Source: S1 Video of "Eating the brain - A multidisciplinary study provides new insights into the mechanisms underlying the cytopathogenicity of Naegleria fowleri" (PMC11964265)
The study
N. fowleri is a free-living amoeba that can cause a rare, usually fatal human brain infection. The authors set up a co-culture of the amoeba with human HT1080 fibrosarcoma cells and use imaging, flow cytometry, proteomics and Raman microspectroscopy to study how amoebae and host cells interact.

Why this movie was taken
It is part of the basic description of the co-culture system. Unlabeled N. fowleri (strain HB-1) and HT1080 cells were mixed 1:1 in a 35 mm dish and filmed live at 37 °C for 6 h on a Nanolive CX-A holotomographic microscope, which images without added dye, from differences in refractive index. Single panel, 131 frames; the frame interval is not stated (about 2.8 min if the frames evenly span 6 h). No drug treatment is mentioned. The frames are grey with a red overlay; the paper does not say what the red shows. No scale bar or clock is visible in the first and last frames, and no label marks which cells are amoebae.

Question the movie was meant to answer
How do the amoebae and the human cells behave, and what happens to each, when they are kept together for several hours?

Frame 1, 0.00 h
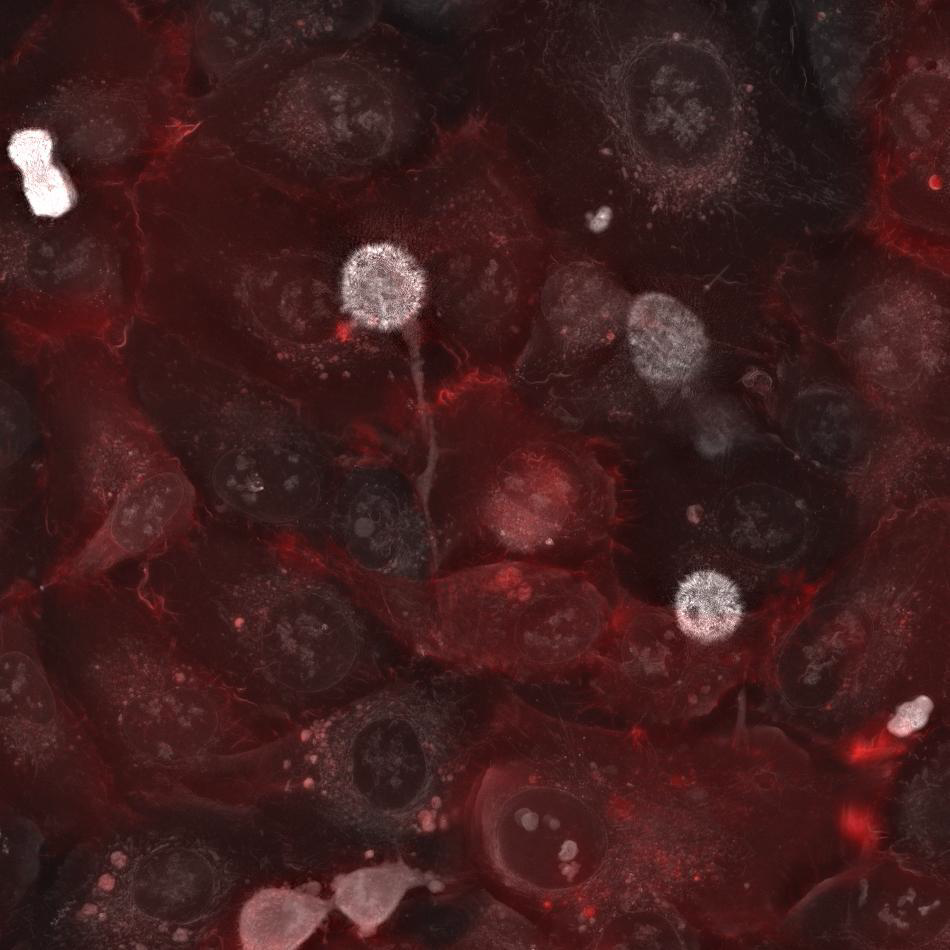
This co-culture pits a predator against a living sheet of food. HT1080 fibrosarcoma cells grip the dish and one another through adhesions and actin. *N. fowleri* trophozoites crawl by pushing out blunt, actin-driven lobes; in other work they kill host cells by contact, through pore-forming proteins and secreted proteases, and by nibbling pieces off with food-cup mouths. Mixed 1:1, the two are followed to see who attacks, who survives and how fast.

At the start most HT1080 cells look healthy. They lie flat and nearly confluent, with smooth oval nuclei, dense nucleoli, and granules and droplets, probably lysosomes and lipid, gathered around the nucleus. Fine filaments around one nucleus are probably mitochondria. Ruffled edges and thin fibres at cell borders suggest active membranes; the overlay is strong there, but its meaning is unknown.

Several compact, highly refractile bodies sit on or among the flat cells. Their high refractive index means dense or thick contents, so they could be amoebae, just settled and not yet spread, or HT1080 cells rounded for division or death. One trails a long, thin process, perhaps a retraction fibre or tail. Crawling by blunt lobes would identify amoebae; respreading or division into two flat daughters would identify HT1080 cells. No host damage can yet be pinned on an amoeba.

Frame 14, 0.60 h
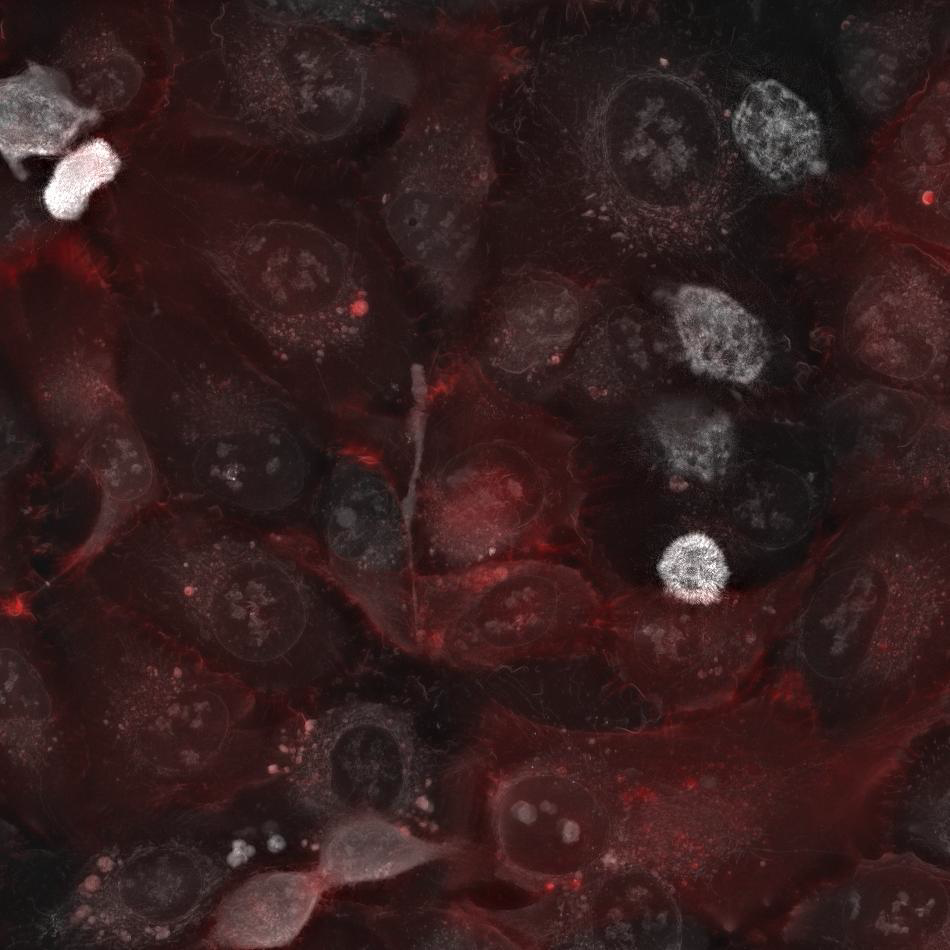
The most mobile bodies are probably *N. fowleri* searching the host sheet before it shows damage. Pale, often lobed bodies appear over different HT1080 cells and are gone minutes later. The related *N. gruberi* crawls at about 15 µm per minute on a flat surface (PMC12687775), or roughly 40 µm between frames 2.8 min apart, so such amoebae could cover several body lengths between samples, though drifting cells would look similar and the smallest bodies may be debris. By 0.60 h several larger bodies with pitted, probably vacuolated interiors lie among the cells, possibly amoebae gathering. One very dense body keeps bending and rounding without travelling far, so it is active but unidentified; another stays round in place.

The HT1080 cells keep their nuclei, nucleoli and granules, even where visitors passed, so brief contact has not visibly lysed them. A smooth, joined pair is tapering outward, probably HT1080 daughters respreading after division.

The long process remained after its round neighbour left, so it was not that body's tail; it is probably an HT1080 protrusion or retraction fibre.

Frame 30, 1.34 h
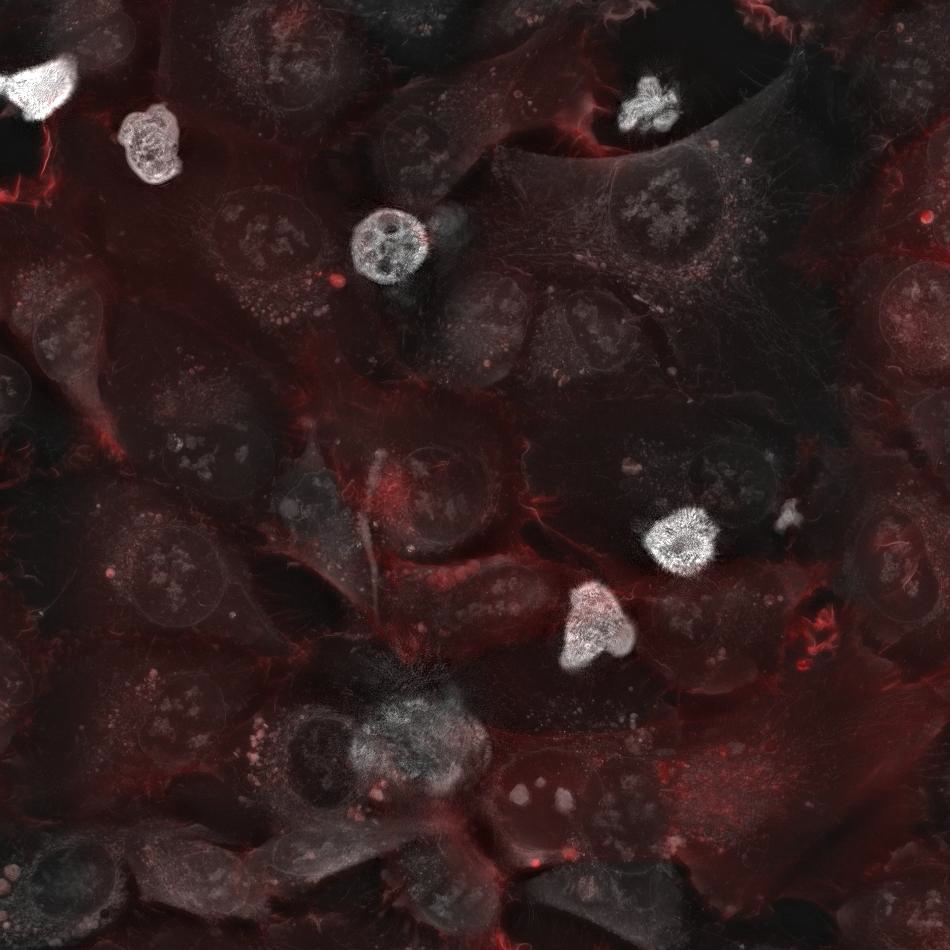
*N. fowleri* is probably now patrolling the sheet actively. Vacuole-filled bodies with blunt, changing lobes keep appearing over different HT1080 cells, and several carry broad bulges like pseudopods. This strengthens the amoeba reading, although blebbing human cells could look similar and individuals cannot be followed between samples. The dark, round compartments in one body are probably vacuoles; nothing shows whether they hold host material. The long-stationary round body has become more irregular without respreading or dividing, so its identity stays open.

The HT1080 cells carry on their own programmes. The joined pair has flattened and shows nuclei, supporting daughters respreading after division. An elongated cell has moved its nucleus steadily forward, leaving a tapered rear, as in migration. Lower in the sheet, one cell carries its first few round blebs from about 1.15 h, while a large lobed body lies close by.

From about 0.97 h, a gap opens beside the large-nucleus cell, whose edge is drawn into a smooth arc, probably under actomyosin tension between remaining adhesions. No large amoeba is seen in the gap as it starts, so ordinary migration or tension could open it; a small knobbly body, unidentified, sits in it by 1.34 h. Neighbouring nuclei remain intact, so the sheet is rearranging without obvious lysis.

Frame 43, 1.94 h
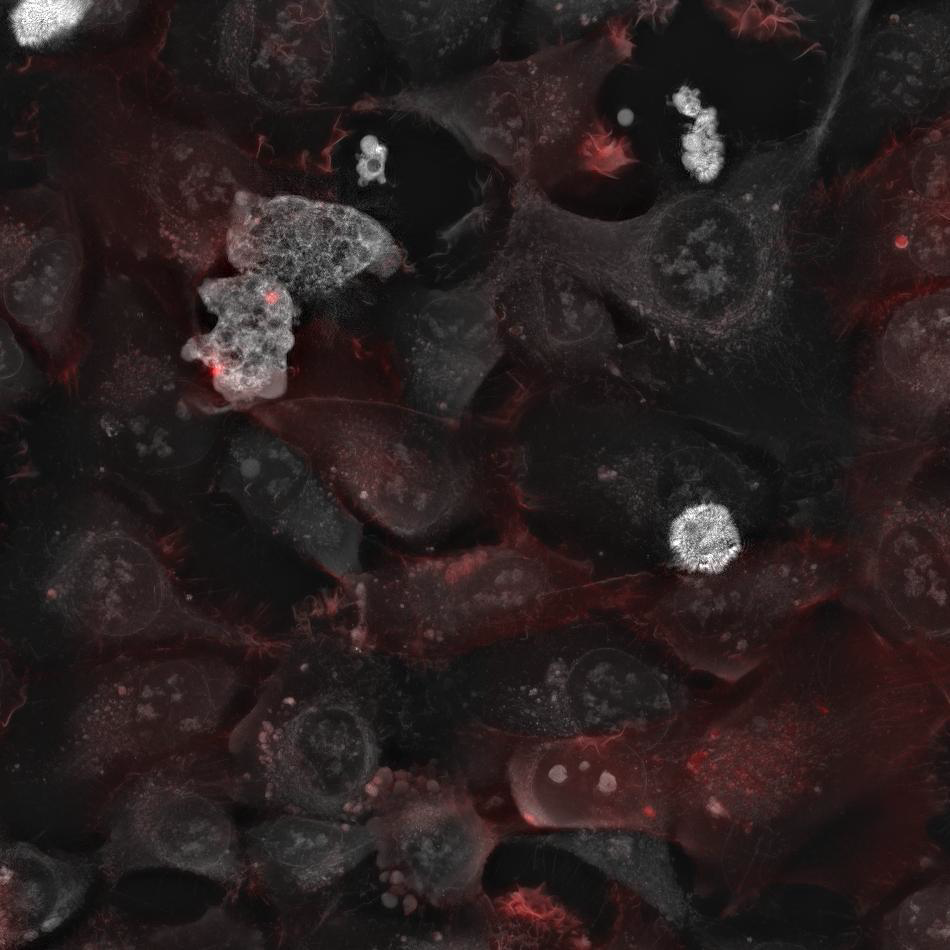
Two *N. fowleri* trophozoites have probably paused to work at one spot. From 1.48 h, two large bodies packed with vacuoles stay side by side, pushing out smooth, vacuole-free lobes in changing directions. That division into clear lobe and granular interior fits actin-driven pseudopods and firmly strengthens the amoeba reading.

The first candidate for feeding appears as they arrive. A single large overlay-positive granule had sat beside the nucleus of the flat host there since the start. It is last seen at 1.43 h; at 1.48 h it is gone from the host, and compact overlay-positive spots of similar size lie inside the amoebae. Nibbling would explain this, but the granule could have dispersed and the spots could be the amoebae's own; no bite is resolved.

The HT1080 sheet opens around them from about 1.5 h, clearly by 1.66 h, as neighbouring cells draw apart with their nuclei intact. Loosened adhesions, pushing or ordinary migration could explain this. In the earlier gap, the knobbly body reshapes without leaving, so it may be a damaged cell rather than a crawler.

Lower in the sheet, the HT1080 cell with a few blebs gains a full fringe of them from 1.57 h, after the lobed body beside it has left. Its nucleus remains visible. Because the first blebs came earlier, spontaneous blebbing is as possible as injury.

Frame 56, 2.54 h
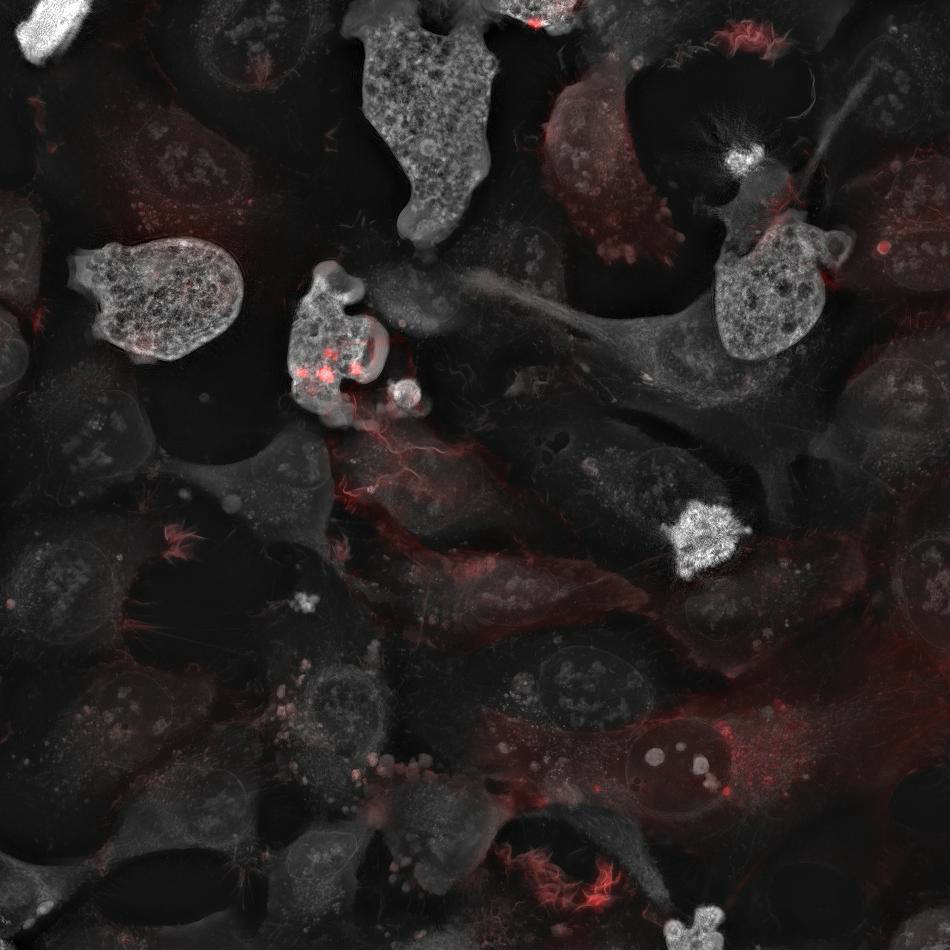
Several *N. fowleri* trophozoites are now probably foraging across the sheet. The pair parts at about 2.22 h, touches again until 2.35 h and then separates, so amoebae meet and leave one another as freely as they do hosts. Four large vacuolated bodies with clear, changing lobes now occupy the upper sheet, with a fifth at its edge. The one rich in overlay-positive spots curls a smooth lobe toward a small dense bead, much like a food-cup, though no ingestion is visible. Its spots could be swallowed material or its own organelles.

Another amoeba crosses the strip of HT1080 cytoplasm between the two gaps. It reaches the strip from the ruffled edge of the cell above at 2.12 to 2.22 h, and by 2.31 h, as it moves onto the large-nucleus cell, the strip has narrowed to a taut arm and the gaps have joined. That cell draws in to a narrow body with a long arm, and its nucleus becomes hard to make out, partly because it is covered. The neighbour above shrinks to a blebby oval. The timing makes contact injury or pulling likely, but detachment under existing tension could do the same, and lysis is not shown.

Lower down, the earlier blebbing cell carries fewer blebs and remains attached, so that insult was not rapidly lethal.

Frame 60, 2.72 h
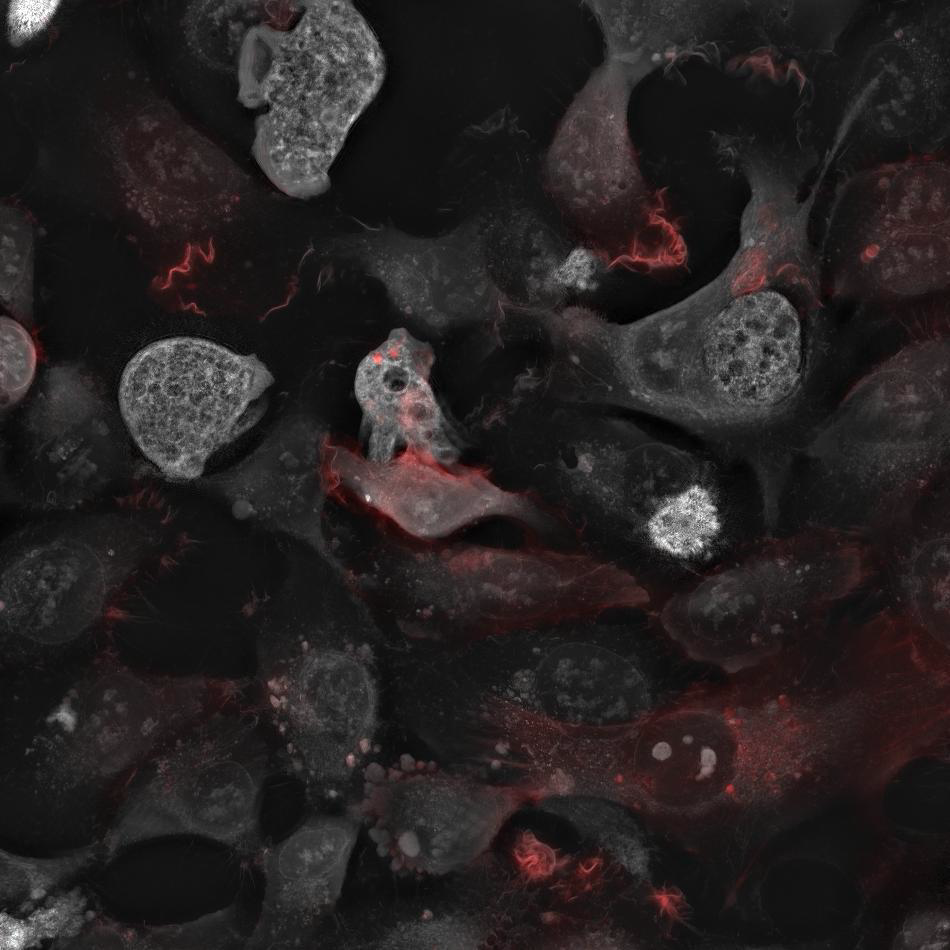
At least one *N. fowleri* is probably working on a host cell rather than only searching. The trophozoite with overlay-positive spots stays at one HT1080 cell's edge, reshapes, and by 2.72 h spreads prong-like extensions against it. From 2.68 h the flat host cell draws in and becomes denser and smoother, and its neighbour-facing margin pulls away. Pulling, nibbling or toxic injury could trigger such actomyosin contraction. The amoeba's spots rearrange and a large round vacuole appears, but no host fragment is seen entering.

The large-nucleus HT1080 cell retracts its long arm while an amoeba remains on it. That amoeba loses its lobes and rounds up inside the cell's outline; whether it is above, below or engulfed is unclear. A probable host nucleus is visible beside it, so the cell has not obviously lysed.

Its blebby neighbour loses most blebs and forms curling ruffles, which suggests a live, actin-driven edge and weakens my earlier suspicion of injury there.

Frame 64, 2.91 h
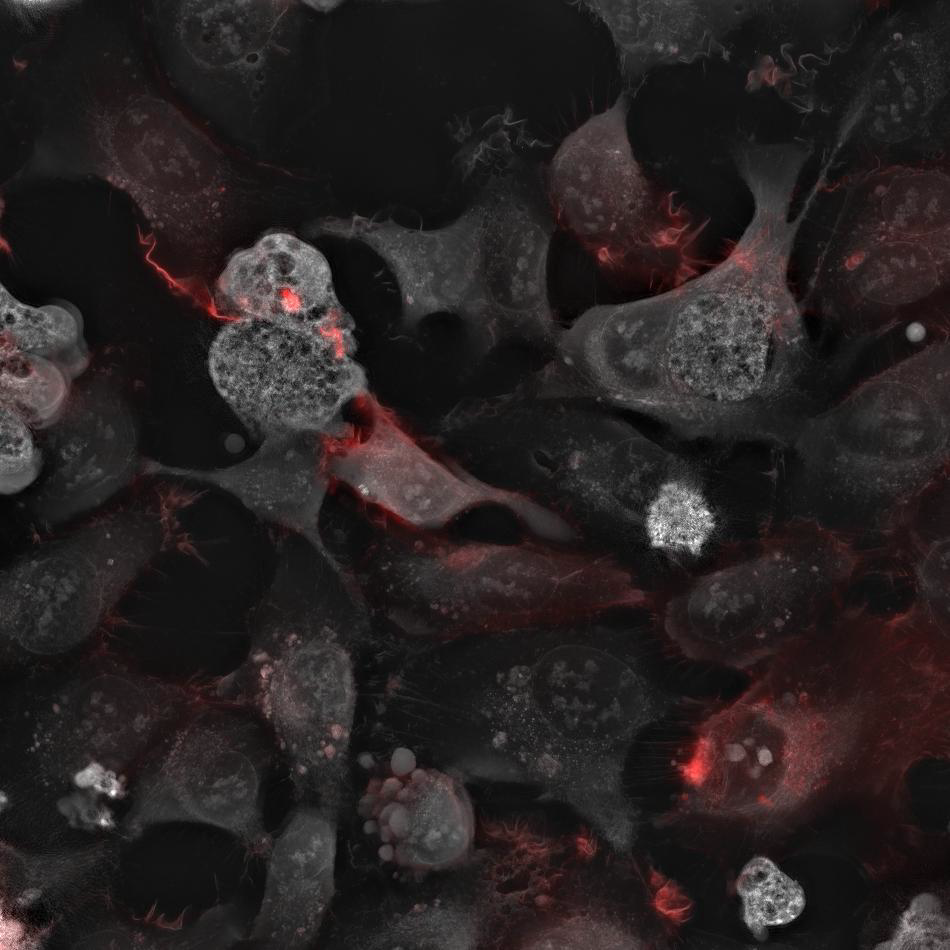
At least one *N. fowleri* is now mechanically pulling on host tissue. The trophozoite with overlay-positive spots leaves the contracted HT1080 cell by 2.77 h. By 2.82 h a thin host strand runs up to its trailing end, and at 2.86 h, as the amoeba turns away, the strand is stretched like a tether. At 2.91 h no free strand is visible: a second trophozoite now lies over its path, the host still rises to a point against that amoeba, and overlay-positive material sits on the first amoeba's flank in line with it. Adhesion may have drawn out host membrane, and a torn-off piece would amount to nibbling, but severing and uptake are not seen. The host cell keeps its nucleus.

The lower blebbing cell rounds up abruptly between 2.86 and 2.91 h, with larger blebs and denser contents, so my earlier view that it had withstood injury looks doubtful. Its neighbour pulls back in the same interval, suggesting lost adhesion between them. Delayed injury or apoptosis is plausible; no large amoeba is visible touching either.

At the left margin, lobed amoebae now crowd around a round cell. The amoeba within the large-nucleus cell's outline persists beside an intact host nucleus.

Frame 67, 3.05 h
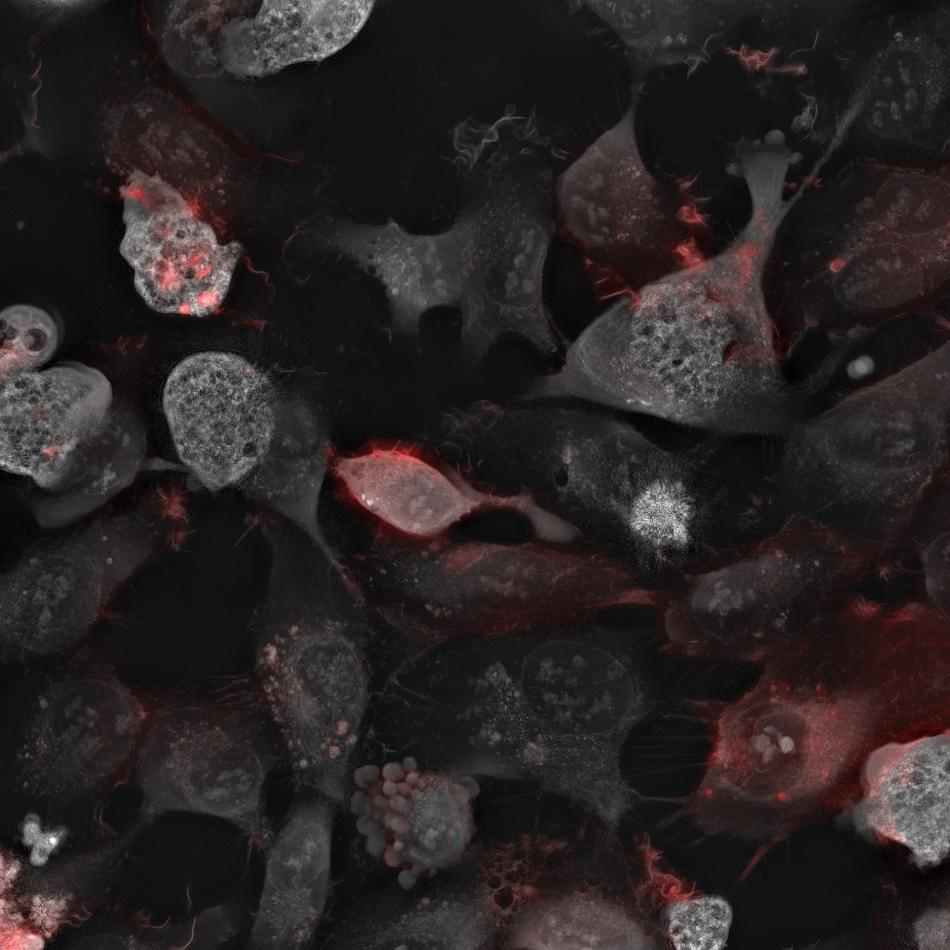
The *N. fowleri* trophozoite with overlay-positive spots has probably moved from one host cell to the next. It parts from its companion, pushes a clear, ruffled lobe toward the HT1080 cell above, and by 3.05 h has its front against that cell's margin. The host's stringy fringe crumples as the lobe arrives and largely disappears, while more spots become visible inside the amoeba. This fits nibbling of host membrane, but the fringe could have retracted and the spots could have shifted into focus; no bite is visible.

The second amoeba stretches to a tapered contact with the contracted HT1080 cell at 3.00 h, then lets go. That cell ends as a compact spindle with a ruffled rim: contracted, but not lysed.

The amoeba within the large-nucleus cell's outline pushes a lobe across the host's border at 3.00 h, then withdraws it, so it is active and unlikely to have been fully engulfed. The host nucleus beside it is now hard to see, possibly covered.

The lower blebbing cell gains more blebs without bursting, consistent with progressive injury.

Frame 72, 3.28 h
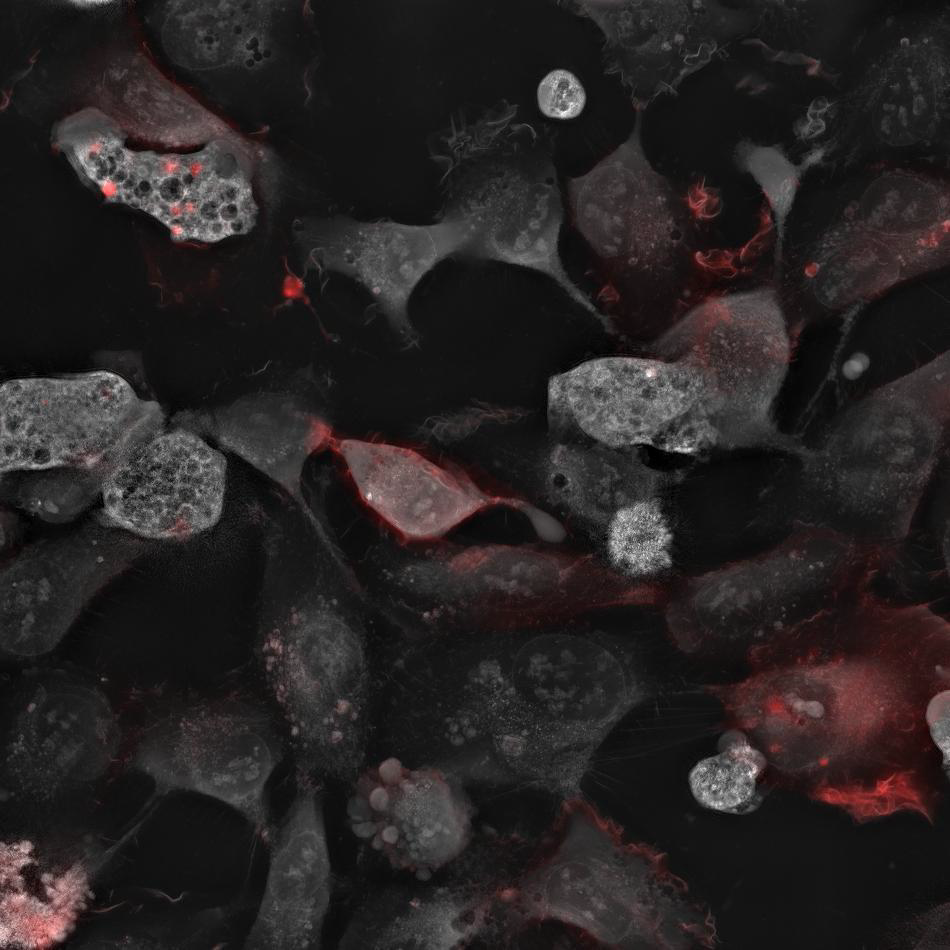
The *N. fowleri* in the large-nucleus HT1080 cell's outline was never trapped: it pushes out clear lobes by 3.09 h, crawls free by 3.18 h, and by 3.28 h overlaps the host below. The cell it left has lost its broad side and is pulled into a compact dome; its upper arm thins to a strand ending in a swelling, whose tip throws out a cluster of blebs by 3.18 h and smooths again by 3.23 h. Lost adhesions plus actomyosin contraction would explain this, with no obvious lysis. The host below also shrinks.

The trophozoite with overlay-positive spots throws out several vacuole-bearing lobes, then wraps a concave side along the upper host's margin as that cell narrows and becomes denser. Its vacuoles are larger, probably from fluid uptake or digestion; bites remain unseen. An overlay-positive bead on a thread stays behind on the dish from 3.09 h, where the amoeba's rear had been, perhaps torn-off host membrane.

At lower right, an amoeba presses a host and departs. The host then extends a broad ruffle there, so its actin machinery still responds, while a smaller vacuolated body, probably another amoeba, arrives. The blebbing cell remains unruptured, with fewer blebs.

